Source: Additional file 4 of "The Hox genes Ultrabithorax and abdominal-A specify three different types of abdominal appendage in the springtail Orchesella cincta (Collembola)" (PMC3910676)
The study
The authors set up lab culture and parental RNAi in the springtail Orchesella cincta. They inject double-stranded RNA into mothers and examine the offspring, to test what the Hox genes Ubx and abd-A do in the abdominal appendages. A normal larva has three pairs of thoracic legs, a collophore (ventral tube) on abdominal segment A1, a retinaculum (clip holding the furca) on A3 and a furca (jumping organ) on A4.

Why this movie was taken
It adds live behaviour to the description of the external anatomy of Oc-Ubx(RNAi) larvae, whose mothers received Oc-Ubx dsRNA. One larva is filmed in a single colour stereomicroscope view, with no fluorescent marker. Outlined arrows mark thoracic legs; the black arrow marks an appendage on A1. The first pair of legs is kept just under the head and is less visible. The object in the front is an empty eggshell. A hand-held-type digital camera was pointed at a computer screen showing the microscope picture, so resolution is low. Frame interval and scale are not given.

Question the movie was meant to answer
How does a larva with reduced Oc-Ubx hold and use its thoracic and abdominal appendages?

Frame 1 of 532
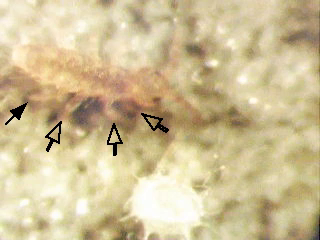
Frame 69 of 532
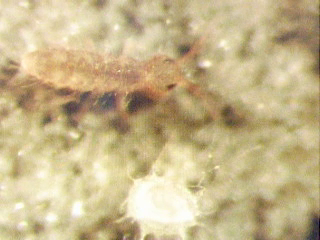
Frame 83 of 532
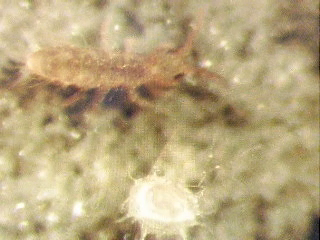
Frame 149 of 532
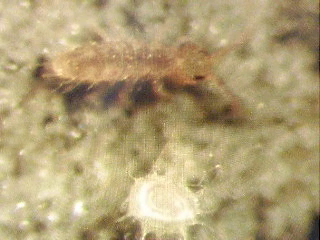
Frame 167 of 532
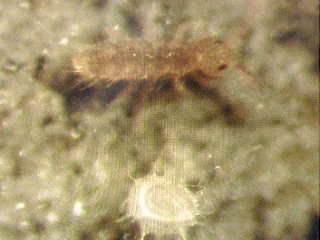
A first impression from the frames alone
The back-to-front stepping wave appears to start at an abdominal segment. Seen: the slender A1 appendage shifts forward while the trunk hardly moves (7-15, 70-72, 120-122, 165-166). Twice the third and then the second thoracic leg swing after it (120-135, 165-180). Known: in walking insects swings run from rear to front, while a collophore is a midline tube serving adhesion and fluid balance, not a stepping limb. Inference: after Ubx depletion A1 may have gained leg muscles and motor neurons linked to the walking rhythm, so function as well as shape may have changed. Passive coupling through the body or substrate is not excluded.

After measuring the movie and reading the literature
Extra leg on springtail belly steps while walking
In one springtail larva that grew legs where its ventral tube should be, the extra leg rests on the ground while the body moves over it and then jumps forward, before the hind leg in four of five steps and at the same moment in the fifth; what drives it was not tested.

What this film cannot show comes first: there is no view of muscle or nerve, no control movie, and one larva seen from one side. Two tests also went against the stronger reading. A strictly earlier A1 is not significant (p=0.09-0.13), and the A1-T3 cross-correlation peaks at zero lag. A lifted phase in which A1 is carried with the trunk failed when measured.

A normal springtail has a single ventral tube on the first abdominal segment. After maternal Ubx dsRNA this larva has a pair of legs there. The first reader saw the near appendage move forward, then the third and second thoracic legs.

The camera filmed a computer screen that refreshed every 4.5 frames, so order is known only to one refresh. I averaged frames within refreshes, tracked the trunk and scored each limb for change that neither still ground nor a moving trunk explains. In five cycles A1 changes at frames 7, 71, 120, 148 and 166, the third leg at 21, 71, 129, 152 and 175, and the second leg at 30, 75, 134, 157 and 179. A1 leads the third leg in four of five and ties in one. The 120 event is weak, 148-166 may be one long swing, and two further A1 events (26, 157) do not fit. Other region boundaries keep the order. With ties allowed p is 0.02-0.04.

The stronger evidence is ground holding. At frames 77-119 the tip fits a ground-fixed place better than a trunk-fixed one in nine of nine refreshes, through a backward recoil of the body; at 131-147 in three of three; at 23-65 in only six of ten. The same spots without the tip match poorly. Forward jumps of about 13 px, judged by eye, come with at most 2 px of trunk motion along the body. A leg does this; a claw that catches and snaps free remains possible.

The paper already says that the A1 legs moved in walking and that the larva uses all four pairs. Its figures show fixed anatomy and expression. It adds that ectopic A4 legs after abd-A knockdown were not moved. The nearest gait paper opened describes rear-to-front waves in beetle larvae with native pygopods. What is left as new is the order and the ground holding in this one larva.

So A1 probably steps, in loose order before or with the third leg. That the wave starts in the abdomen, or that the walking network drives A1, is untested. High-speed side and ventral films of several larvae, and muscle and motor-neuron staining in A1, would decide.

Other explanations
1. Passive catch and release: the claw holds, the body stretches the appendage, it slips and snaps forward. For: ground-held periods precede the jumps, jumps take one or two refreshes, and the lifted-and-carried phase that would argue against it failed its test. Against: jumps occur with little trunk motion and the tip then holds a new place. About 20%.
2. Active A1 muscles timed by load or by body and substrate coupling, not by the central network. Fits all the data; contralateral legs are not visible. About 35%, not separable here.
3. Recording artefact: refresh steps and shadows. Explains the abruptness, and perhaps the weak f120 event; it does not explain ground-held tips, since the same spots without the tip match poorly. About 5%.
4. The wave starts in A1 as a pacemaker: in a cycle the starting segment is arbitrary, and the strict lead is not significant. Not supported as worded.

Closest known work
PMC3910676 (source, opened): the same animal; already states that the A1 legs move in walking and that all four pairs are used. Left as new: ground-held periods, forward jumps and order relative to T3 and T2 in five cycles of one larva.
PMC12045640 (opened at passages; Tribolium larvae): T3-to-T1 posterior-to-anterior wave, pygopod planting coinciding with leg swing start. Same: rear-to-front wave with an abdominal structure tied to it. Differs: wild type, native pygopods, no homeotic leg.
PMC6351550 (opened at passages; Sminthurus ventral tube): muscle-controlled eversible vesicles and adhesion. A native A1 organ already has muscles; no stepping in the passages read.
PMC3520783 (abstract only): Ubx acts in a segment- and lineage-specific way in the fly nerve cord.
Ten searches, limited to titles and abstracts of open papers, gave no gait measurement of an ectopic homeotic leg.

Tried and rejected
'Lifted, carried and then planted' at f147-169, which I first read by eye, is withdrawn as evidence: the trunk-fixed match was only 0.28-0.44, and the ground-fixed score (0.58-0.85) is no better than bare ground there (0.69-0.77) except at f150. Stance over all of f23-65 is narrowed to f23-52. Trunk phase correlation was replaced by template matching. Kymographs were used only as a guide. A reading that T3 stayed at (130,113) after f152 was dropped: that is a fixed substrate mark. Frames after f210 were viewed but not scored because A1, T3 and shadow could not be separated. A strictly earlier A1 and a pacemaker A1 are not supported.

